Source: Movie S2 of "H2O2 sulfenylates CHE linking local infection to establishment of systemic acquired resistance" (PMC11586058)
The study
The authors infect part of an Arabidopsis thaliana plant with bacteria and ask which signals link a local infection to salicylic acid production and resistance in uninfected tissue. Candidate signals include reactive oxygen species (ROS, such as H2O2) and N-hydroxypipecolic acid (NHP).

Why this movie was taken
It is the mutant counterpart of a wild-type movie. The leaf is from fmo1, a mutant that cannot make NHP, inoculated with Pseudomonas syringae pv. maculicola ES4326 carrying the effector AvrRpt2 (OD600 = 0.01), a strain the plant recognises. ROS are reported by the fluorescent dye 2',7'-dichlorodihydrofluorescein diacetate. One panel, shown in false colour; no colour key is given, but blue appears to be low signal, rising through green, yellow and red to white. The printed clock runs from 0 to 1420 min over 72 frames, about 20 min apart. No scale bar is visible. The inoculated area is not marked, and the text supplied does not say how 0 min relates to inoculation.

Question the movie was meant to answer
In a leaf that cannot make NHP, does the ROS signal change after inoculation, and if so when and where?

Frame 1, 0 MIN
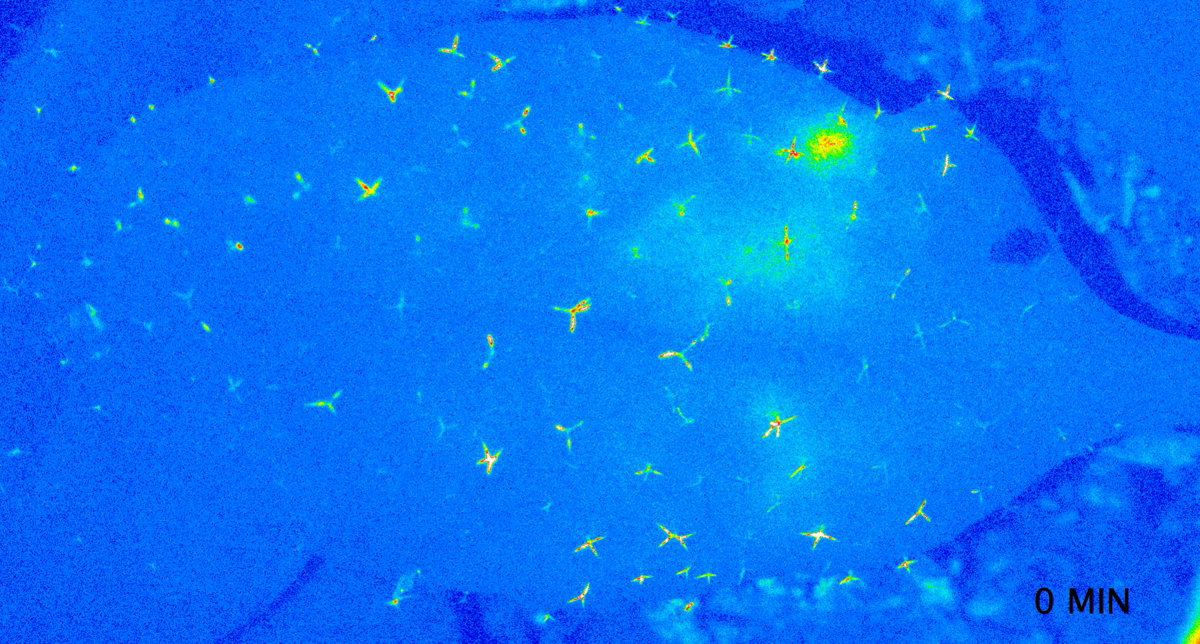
This is a living Arabidopsis leaf whose mesophyll and epidermal cells can detect bacteria, while its veins connect it to the rest of the plant. In other work, AvrRpt2 cleaves the host protein RIN4, which activates the immune receptor RPS2. Calcium influx and oxidant production by NADPH oxidases such as RBOHD follow, often with local cell death. FMO1 normally converts pipecolic acid to NHP, a mobile inducer of systemic resistance; without it, the leaf can still recognise AvrRpt2, so the movie tests whether ROS production needs NHP. Cells de-esterify the dye and oxidants convert it to fluorescent DCF. Because that conversion is largely irreversible, the signal reflects accumulated oxidation, dye loading and dye loss rather than H2O2 alone.

At 0 min most of the blade sits at a low, even signal. One compact patch near a margin, in the half nearer the narrowing, probably petiole end, is already strongly oxidised, and fainter diffuse zones lie across the same half. These may be early responses at inoculated tissue, wounding or uneven dye entry; one frame cannot separate them. The sharp, branched bright structures are trichomes, whose signal probably comes from wall autofluorescence or retained dye, so the blade between them is the tissue to follow.

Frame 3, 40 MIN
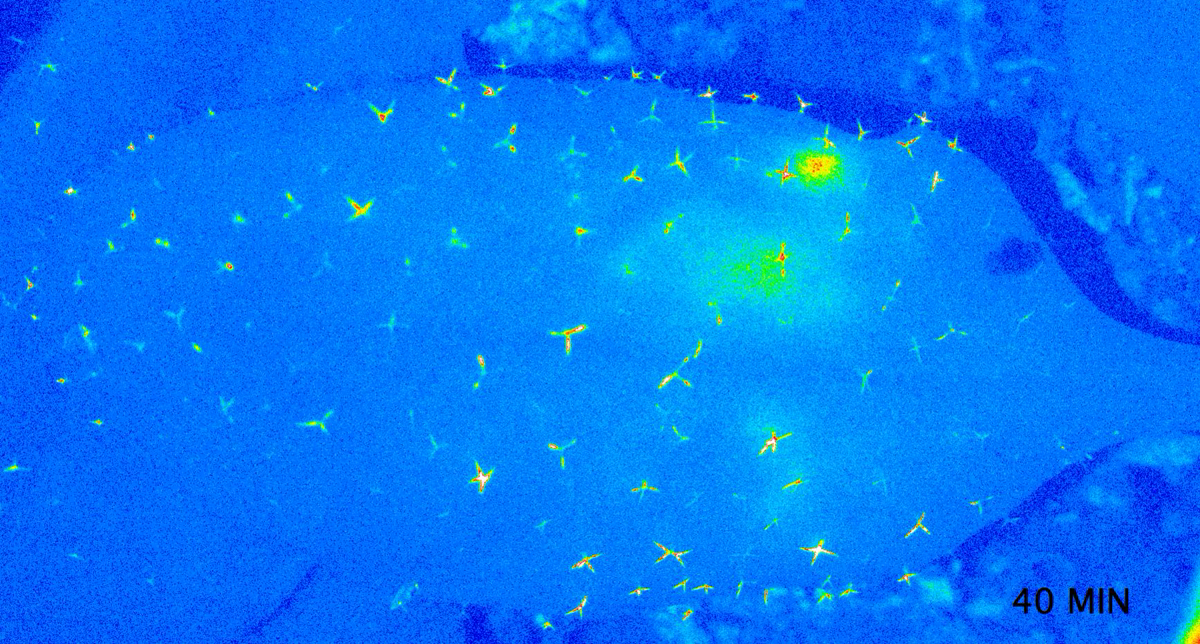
Mesophyll and epidermal cells in the diffuse central zone, in the probable petiole half, have begun to accumulate more oxidised dye. The zone barely changes over the first 20 min, then by 40 min brightens and gains a stronger core beside a trichome whose own signal stays about the same. This selective rise suggests new local oxidation, made without NHP, more than a general brightness change, though late dye entry remains possible. If this is inoculated tissue, RPS2-triggered RBOHD activity is a plausible source, with chloroplasts perhaps contributing.

The marginal patch dips at 20 min and recovers by 40 min, so it shows no clear trend, and the weak zone across the blade has not risen. Distant tissue stays low, with no travelling front: oxidation is building within a pre-existing spot. The blade also shifts and its upper margin moves inward, probably through slow leaf movement, so small intensity changes need caution.

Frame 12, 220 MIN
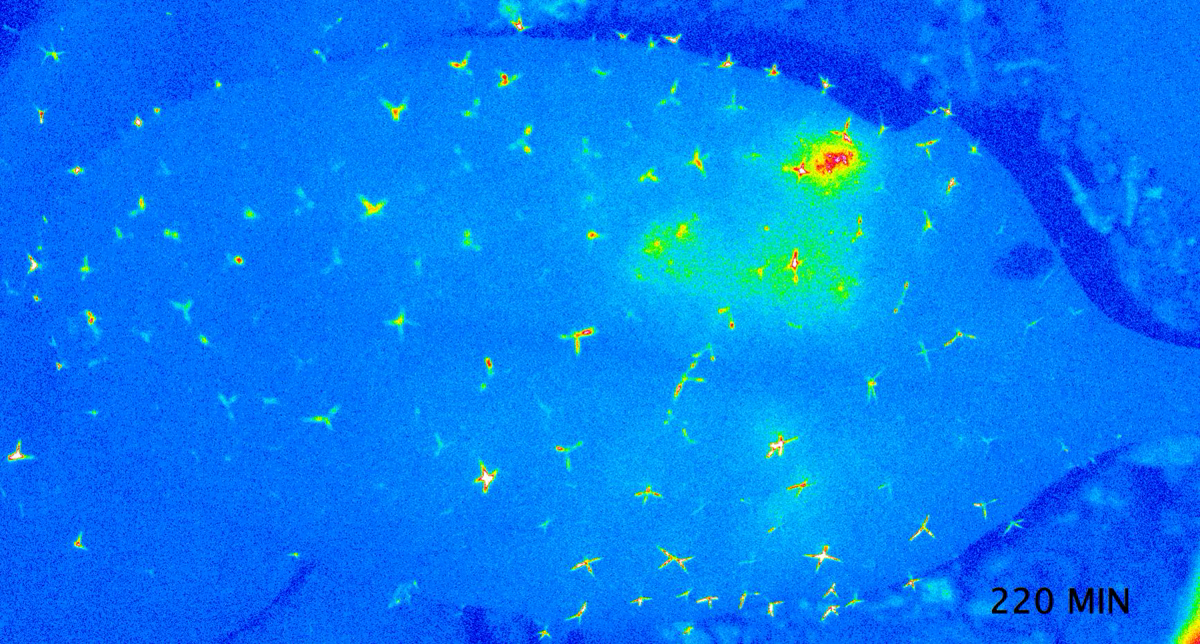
The fmo1 leaf is mounting a sustained, local oxidative response, so ROS build-up at these sites does not require NHP. Cells in the marginal patch now oxidise dye steadily: its core strengthens and widens by 120 min, then rises more slowly and is level by about 200 min. The neighbouring central zone fills in toward the patch, and between about 160 and 220 min cells form separate foci at the tipward and petiole-side edges. One of the two tipward foci surrounds the base of a trichome already present at 0 min; the other lies in ordinary blade tissue.

Foci arising within an already weakly oxidised area suggest cell groups responding at different times rather than one spreading wave. At this low inoculum, uneven bacterial contact and AvrRpt2 delivery could explain that, with RPS2 signalling probably sustaining oxidant production. RBOHD is one candidate source, but the authors' rbohD leaf, given the same strain, also strengthens a compact patch over these hours, so other oxidant sources probably contribute. The abrupt petiole-side edge probably marks the infiltration limit or a vein.

Across the probable midrib, the weak zone barely changes, and the tipward blade stays low, arguing against a general dye rise. Dying cells could add oxidation, but no collapse is visible.

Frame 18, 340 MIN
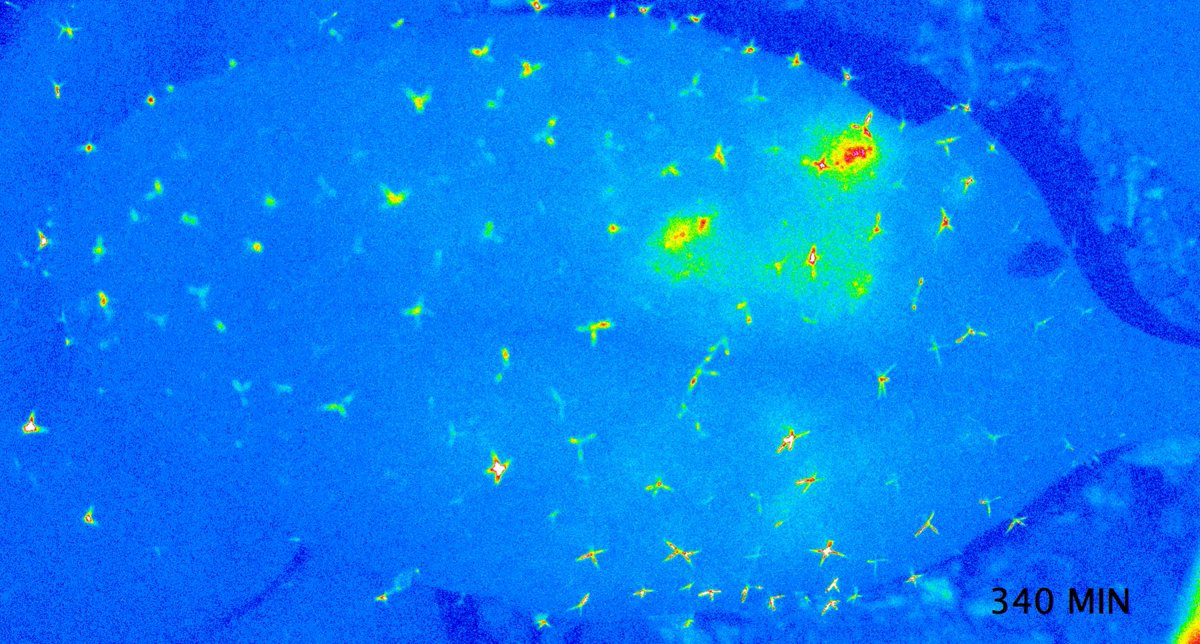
The fmo1 leaf's oxidative response is now diverging between neighbouring cell groups. At the tipward edge of the central zone, cells keep oxidising dye: the two small foci, one of them around a trichome base, strengthen steadily through the whole interval and have merged into one compact patch by 340 min. Around the central trichome, cells lose a little signal over the same period, leaving a weak petiole-side focus. The marginal patch also eases: its strongly oxidised core shrinks gradually from about 240 min and is roughly a quarter smaller by 340 min, while still being one of the two strongest sites.

Opposite trends so close together argue against a change in illumination or whole-leaf dye supply. Tipward cells were probably recognising AvrRpt2 later or more strongly, keeping oxidant production active. Because DCF formation is largely irreversible, fading elsewhere means new oxidation has fallen below dye loss through efflux, bleaching or leakage from damaged cells; it does not prove ROS scavenging. The zone across the midrib stays weak and the distant blade stays low, so oxidation remains local without NHP.

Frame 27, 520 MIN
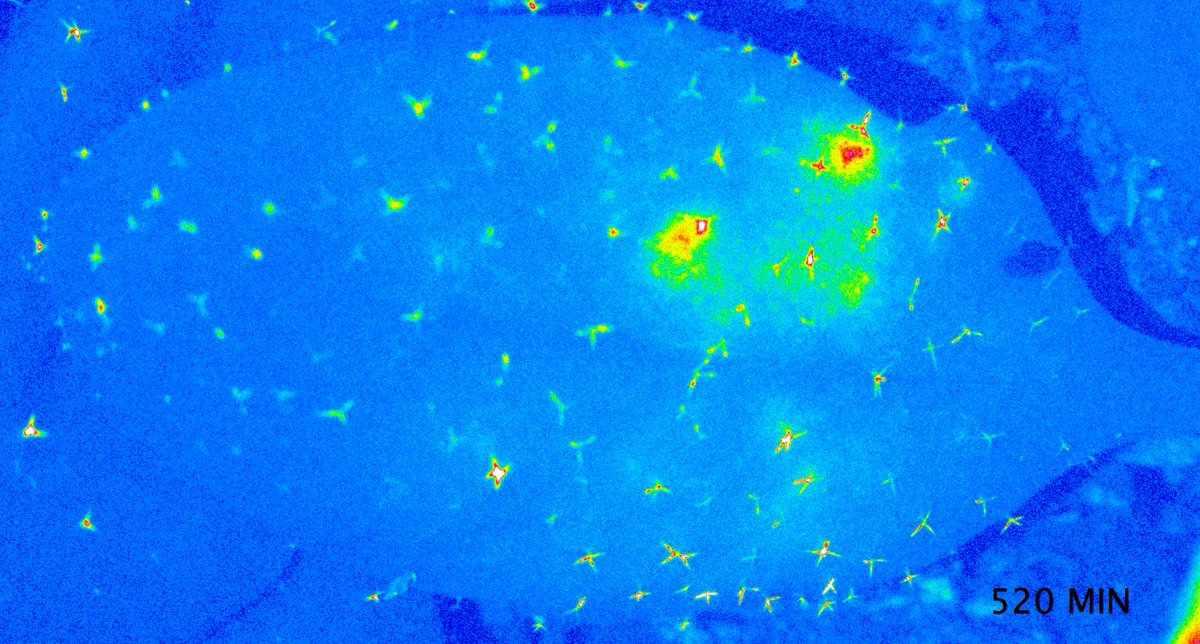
The fmo1 leaf is still producing oxidants within established sites, now with one sharply intensified focus. At the marginward corner of the tipward patch, the base of a trichome and its immediate neighbours climb from strong signal at 340 min to the top of the display range by about 440 min and stay there, while the surrounding patch brightens and widens only slightly. Because that trichome has marked the same spot since 0 min, the steep rise probably reflects oxidised dye collecting in the trichome's base or socket cells within reacting tissue. A few neighbouring mesophyll or epidermal cells in an intense burst remain an alternative, and no collapse is visible.

The marginal patch redistributes, its elongated core becoming more compact as the surrounding moderately oxidised zone broadens. Around the central trichome and at the petiole-side focus, signal recovers modestly by 520 min, so the earlier decline was a temporary lull, not a lasting shutdown. The weak zone across the midrib and the distant blade remain essentially flat: ongoing oxidation without NHP has still produced no detectable spread through the leaf.

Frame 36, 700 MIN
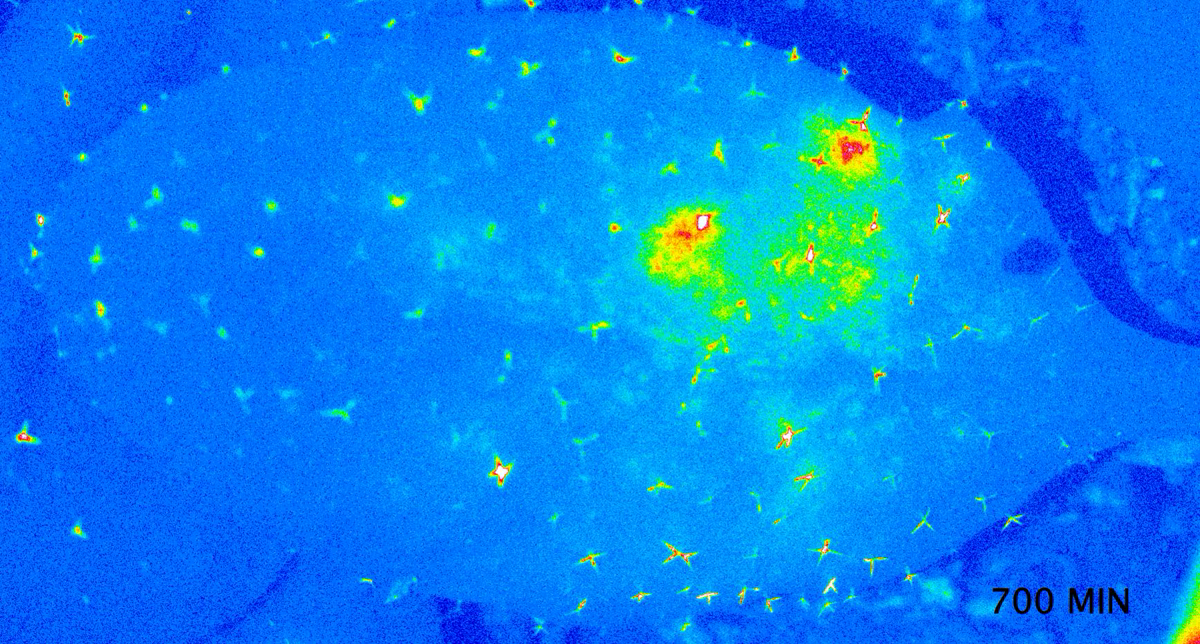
Cells between the separate foci are now oxidising dye too, so the fmo1 leaf's response is merging into one broad, uneven zone. The change is small until about 580 min, then quickens: many small spots brighten around the central trichome, and signal bridges toward the marginal patch. The tipward patch also extends along its midrib side toward the central zone. Scattered brightening across the gap suggests many cell groups crossing a threshold, probably as bacteria multiply and deliver more AvrRpt2, although ROS passing between cells or leaking DCF could help join the foci. The strongest cores gain less, perhaps because their responses are nearing a plateau.

Beyond this zone, a faint mottled patch slowly strengthens tipward on the same side of the probable midrib, so oxidised dye is no longer confined to the established sites. It could be weak secondary oxidation or late dye entry. Most of the distant blade stays low, and the zone across the midrib changes little, so strong oxidation without NHP remains local.

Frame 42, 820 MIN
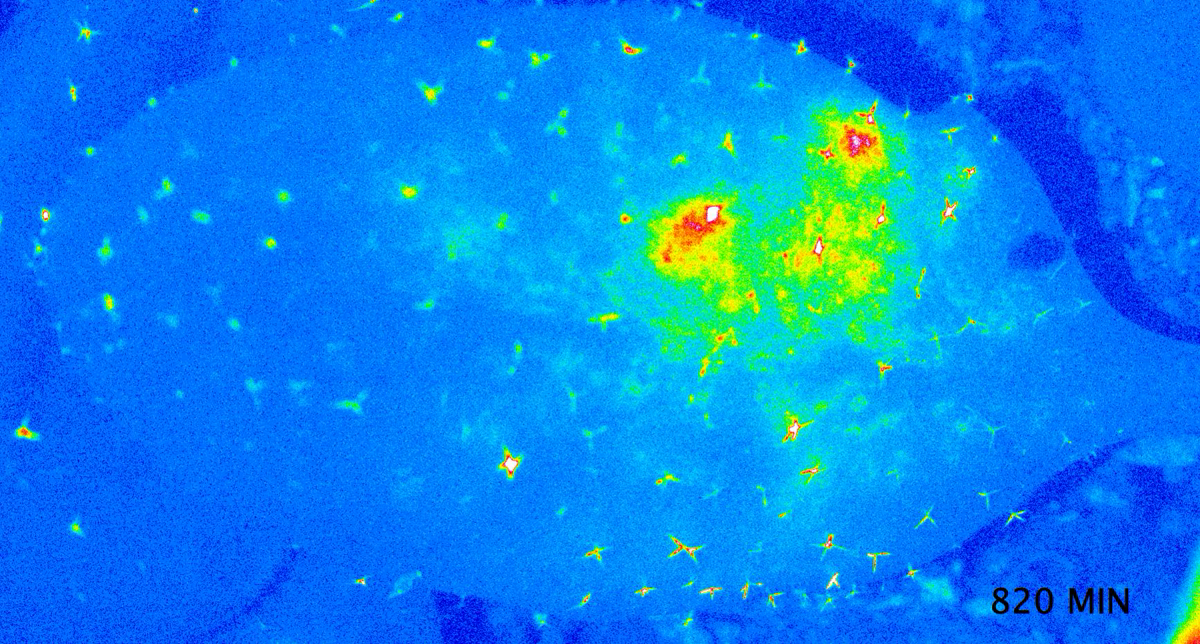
The fmo1 leaf's oxidative response is still intensifying, mainly by filling in tissue already involved. Cells between the tipward patch and the central zone rise clearly by 780 to 820 min and begin to join them, although this bridge stays weaker than either side. The marginal patch's core climbs to near the top of the range, and the tipward patch strengthens beside its saturated trichome base and at a second small spot on its tipward edge. This gradual rise, without a sudden jump, means the cores had not plateaued as I suggested; new oxidation still outpaces dye loss, probably because RPS2 signalling continues and perhaps because bacteria keep multiplying.

Cells on the midrib side also brighten, but strong signal stops short of the probable midrib. In other leaves, major veins limit infiltration through air spaces, so this edge may mark where bacteria were introduced. Across it, and in the tipward mottled patch, small cell groups now rise slightly. Weak secondary oxidation without NHP is possible, as are sparse bacteria or slow dye conversion; most of the distant blade remains low.

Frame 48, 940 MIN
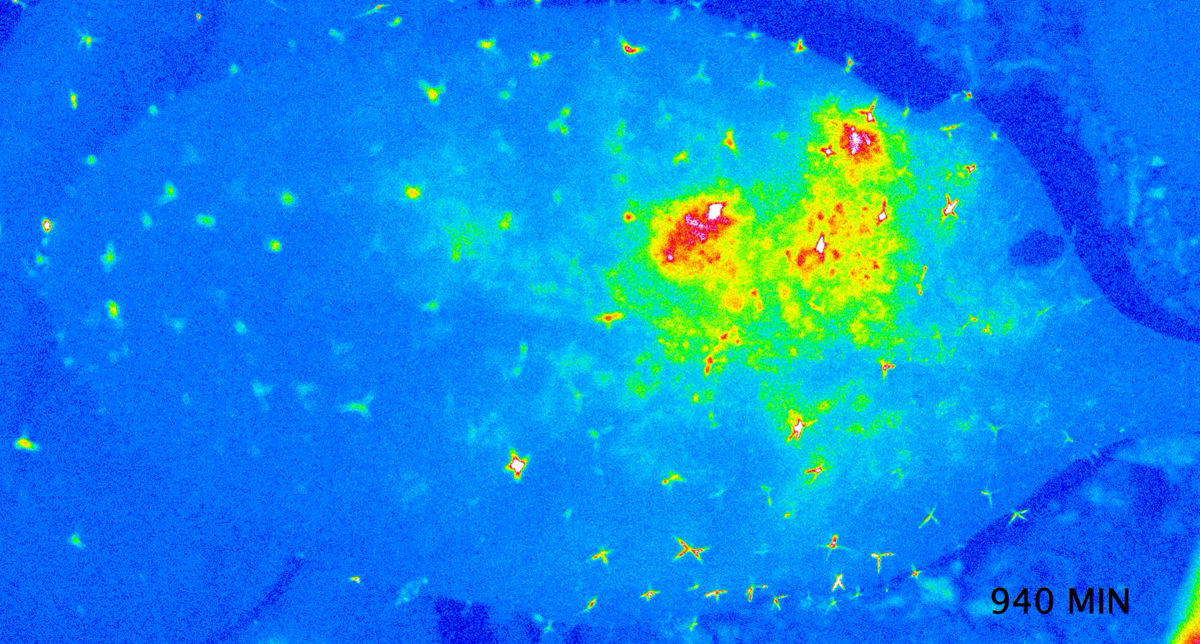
The fmo1 leaf's oxidative response now grows fastest on the midrib side of its main zone. Cells between the two larger patches and the probable midrib climb from weak to moderate or strong signal, and the bridge between the patches fills further, so the zone expands toward the vein. In the tipward patch, cells oxidise dye steadily until the strong core spans most of the patch, with several points near the top of the range by 920 to 940 min. Around the central trichome, small separate foci multiply from about 880 min. This patchiness suggests that individual cells or small clusters reach strong bursts, probably RPS2-driven, at different times, perhaps beside bacterial microcolonies. Some may be dying, but no collapse is visible.

Across the probable midrib, cell groups near a trichome rise gradually to moderate signal, as do the tipward mottled patch and small groups toward the petiole. A lower-signal strip still separates the two sides, so a continuous front is not evident there. Vein-borne or cell-to-cell signals acting without NHP could explain these outlying rises, as could sparse bacteria or late dye conversion. The far tip stays low, which argues against a leaf-wide dye increase.

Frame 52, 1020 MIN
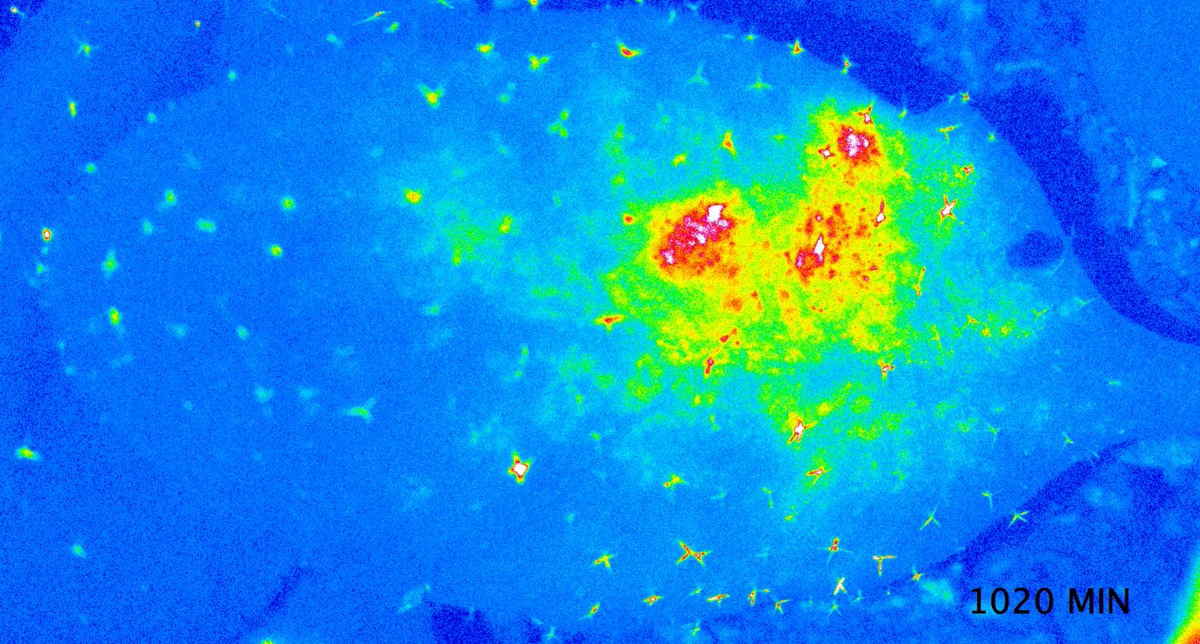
The fmo1 leaf is still adding oxidised dye at a steady pace, and the largest gain is again in cells between the main cores and the probable midrib. In the tipward patch, scattered saturated points enlarge and begin to join along its core, and around the central trichome the small foci strengthen in place and partly merge. Because these foci stay put as they grow, cell groups are probably raising their own RPS2-driven output, with neighbours joining in, rather than passing a wave along. The bent focus beside the central trichome could be its base or surrounding socket cells retaining dye.

Cells toward the petiole form a speckled band of moderate signal, and groups across the probable midrib, including a ring-like group toward the tip, gain by similar or larger amounts. The strip along the midrib lags behind tissue on both sides, and the sharp midrib-side edge holds, so the vein or infiltration limit may still constrain strong oxidation. Trichomes elsewhere and the far tip barely change, which argues against a general brightness rise. Weak secondary signalling without NHP and sparse bacteria both remain possible.

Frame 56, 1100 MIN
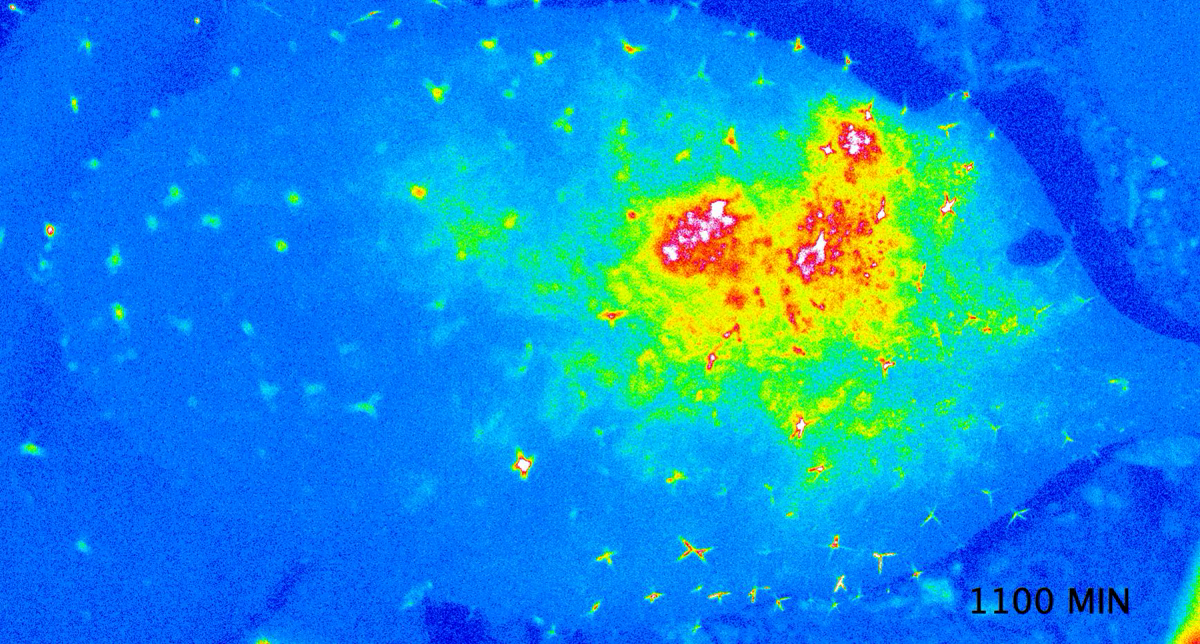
The fmo1 leaf's oxidative response keeps deepening gradually, with no sign of shutting down. In the tipward patch, saturated points join along more of the core. Beside the central trichome, the bent focus grows into a broader irregular cluster, which weakens my idea that it was only the trichome base or socket cells and favours neighbouring mesophyll or epidermal cells joining the RPS2-driven burst.

Between these cores and the probable midrib, cells form new or stronger foci, including a short elongated one and a small spot near the midrib-side edge that appears by 1040 min and strengthens in place. Some may lie along minor veins, but veins are not resolved here.

Across the midrib, cell groups also rise, and the low strip between the sides becomes less distinct, though it remains. Parallel increases on both sides fit local activation better than a front crossing the vein; sparse bacteria or NHP-independent signalling could explain them. The far tip stays low.

